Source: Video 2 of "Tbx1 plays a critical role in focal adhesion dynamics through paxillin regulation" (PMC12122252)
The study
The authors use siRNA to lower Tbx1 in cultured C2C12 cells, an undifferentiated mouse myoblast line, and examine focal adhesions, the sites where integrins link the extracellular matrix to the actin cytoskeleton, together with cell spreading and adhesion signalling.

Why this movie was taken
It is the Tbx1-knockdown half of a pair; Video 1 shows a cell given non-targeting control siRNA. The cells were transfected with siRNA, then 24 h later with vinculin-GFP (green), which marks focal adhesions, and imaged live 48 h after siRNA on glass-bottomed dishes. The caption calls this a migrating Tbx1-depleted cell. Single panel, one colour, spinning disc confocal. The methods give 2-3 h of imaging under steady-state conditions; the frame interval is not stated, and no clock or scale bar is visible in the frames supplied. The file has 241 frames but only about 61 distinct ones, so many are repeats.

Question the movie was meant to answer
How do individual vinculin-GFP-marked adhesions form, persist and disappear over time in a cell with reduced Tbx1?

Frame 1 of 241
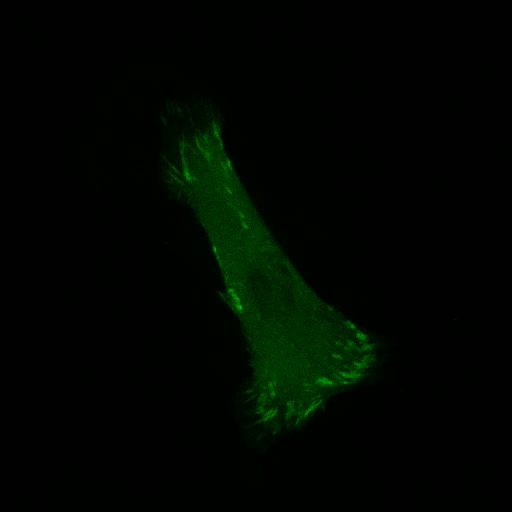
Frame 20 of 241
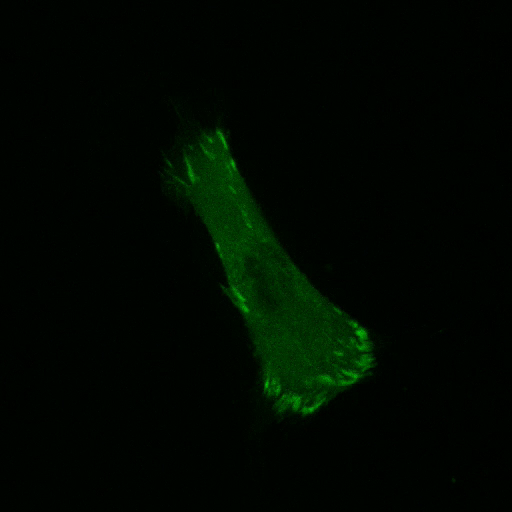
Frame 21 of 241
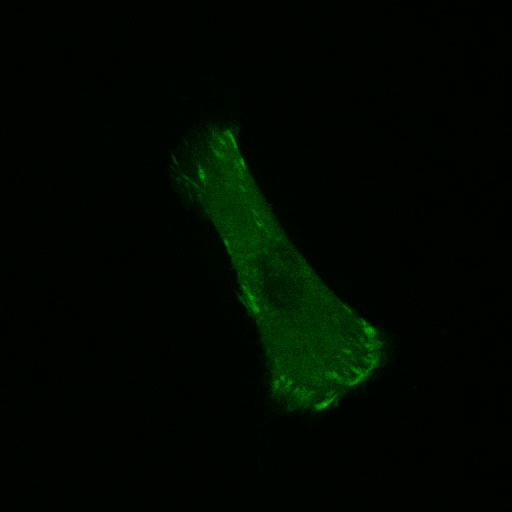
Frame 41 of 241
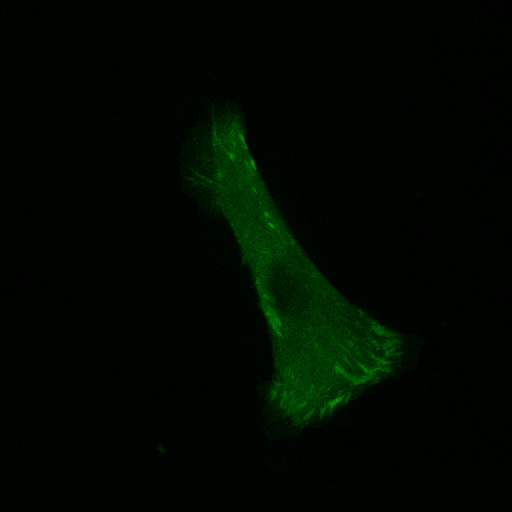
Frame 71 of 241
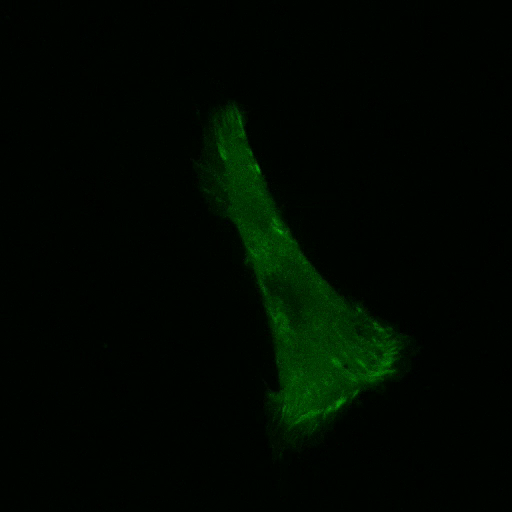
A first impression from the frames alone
Both ends spread and contract in near-synchronous, repeating cycles. Seen: the broad and narrow ends mostly extend together (around frames 41, 131 and 172-186) and draw in together (around frames 14-20, 101-117, 161 and 206-221), so the usual front-rear alternation is missing. Established: migrating cells normally keep Rac-driven protrusion and Rho-driven contraction at opposite ends. Inference: a cell-wide signal, such as pulsed RhoA activity, calcium or membrane tension, may couple the ends, and poor polarity could be a consequence of Tbx1 loss. Few cycles were recorded, so regularity is unproven, and light stress is an alternative.

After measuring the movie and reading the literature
Cell ends retract together, but cycling is weak
In one Tbx1-depleted muscle precursor cell, the two ends changed size in the same direction in 18 of 24 time steps and finally drew in together, but the link is weak, no regular rhythm is shown, and one cell cannot tie it to Tbx1.

What the claim would need is mostly missing: several cells per condition, rescue, signalling reporters and a light-dose control. Of the tests I could run, regular rhythm failed and synchrony was weak.

The movie has 25 different images, about one per 5-7.5 min (inference). I measured the area of each end. In the reader's seven windows both ends moved the same way in six, but clearly at both ends in only four. In frames 1-20 the narrow end barely changed (-76 px against -1546), and in frames 101-117 it grew by 238 while the broad end lost 2213. At t6-7 the ends also moved oppositely.

Over the whole movie the signs agree in 18 of 24 steps (p=0.022), and in 14 of 19 before the final collapse. The size of the changes is less well coupled: r=0.37 (p=0.035), falling to 0.29 (p=0.115) without the collapse and to about zero when a higher threshold leaves only the thicker body. With a sector measure it is not significant (p=0.18-0.56). Any synchrony thus sits mainly in the thin marginal veils. A five-image rhythm passes surrogate tests only after one aggressive detrending, and only at the broad end. The ending is not a cycle: the cell shrinks to 0.65 of its starting area.

Focus is not fully excluded, since the correlation vanishes when texture or in-plane intensity is controlled for, although both also change with contraction. Retraction fibres and still sharp adhesions show real edge withdrawal.

The control cell tends the other way: 9 of 22 signs agree, r -0.25 to -0.31. The difference from the knockdown cell does not clear zero against the full control series, only against its later part. With one cell each, of different shape, Tbx1 cannot be credited.

The likeliest account is a weakly polarised cell with locally active lamellae at both ends, plus a late cell-wide loss of spreading. Contractile pulses remain possible; light stress is a fair rival for the collapse. These causes are untested.

I opened every figure. None plots edge motion or end coupling; Fig 1B shows only early stills of the broad end with a migration arrow, whereas the movie later shows that end withdrawing. A reviewer warned that migration rate could confound disassembly. The practical point is that late adhesions in this cell belong to a retracting cell.

The nearest paper opened describes opposing lamellipodia, random or in antiphase. What remains new is a weak in-phase tendency in one cell.

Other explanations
1. Cell-wide contractile pulses (RhoA, calcium, tension) couple the ends: about 25%. For: 18/24 signs, near-zero lag. Against: weak, threshold-dependent r, opposite steps, no reporter; 5-7.5 min sampling could miss or alias short pulses.
2. Illumination or dish stress: about 35% as cause of the late collapse (can coexist with the best explanation), 10% for the earlier swings. For: one-way late decline; fluorescence excitation changes fibroblast contractility before shape, and strong exposure reduces spread area (PMC4686977). Against: in that paper the first response is relaxation; the control here grows to 1.62 of its starting area, though light dose is not stated and the control starts partly out of focus.
3. Focus drift or threshold effect gives joint veil loss: about 10% as full cause. For: partial correlation drops from 0.37 to 0.08 (texture) and 0.02 (total intensity), although it stays 0.37 with nuclear contrast; the first two also change with contraction, so not decisive. Against: retraction fibres and sharp adhesions at retracted edges; brightness-scaled thresholds keep r positive (0.06-0.41). Axial stage drift would give anticorrelation (inference).
4. Tbx1 loss causes poor polarity through slow adhesion disassembly: about 15%; untestable with one cell per condition. Fig 3A reports smaller fixed spreading area after knockdown, which fits poor spreading but says nothing of cycles.
Percentages overlap because causes can combine.

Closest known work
Nearest, opened (passages): PMC5436877, a model of two lamellipodia at opposite cell ends, describing melanoma cells (Park 2017) that are persistently polarised, random (continually extending and retracting protrusions) or oscillating out of phase. Same: two competing or coexisting ends without a fixed front. Differs: its oscillators are antiphase, this cell is weakly in phase; other cell type, no Tbx1. Left as new: only a weak in-phase tendency in one knockdown cell.
PMC10724141, opened passages: local Rac-then-Rho protrusion-retraction cycles in A431 cells; no opposite-end synchrony in the passages read.
PMC4686977, opened passages: light alters fibroblast contractility before shape; widefield, relaxation first, no cycles.
PMC8718804, opened passages: blue light changes PC3 motility by intensity.
PMC7380942 and PMC7710677, abstracts only, not opened: Rho/Rac waves between leading and trailing edge; local contraction pulses depending on GEF-H1.

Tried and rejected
Repeated frames: handled with 25 distinct images. Segmentation noise: at most 10 px. Absolute and brightness-scaled thresholds. Lags: no consistent leader. Periodicity with AR(1) surrogates: not robust. Focus measures: not separable from contraction. Flank-sector anticorrelation: dropped as support, since sideways drift can cause it. Knockdown-control bootstrap: interval includes zero against the full control. Kymographs: two of four lines were badly placed and not used. Frame interval from Fig 1B: labels 12 and 18 did not match t2 and t3 cleanly by eye, so the interval stays nominal. No in-phase whole-cell precedent in the searches, which match titles and abstracts only.

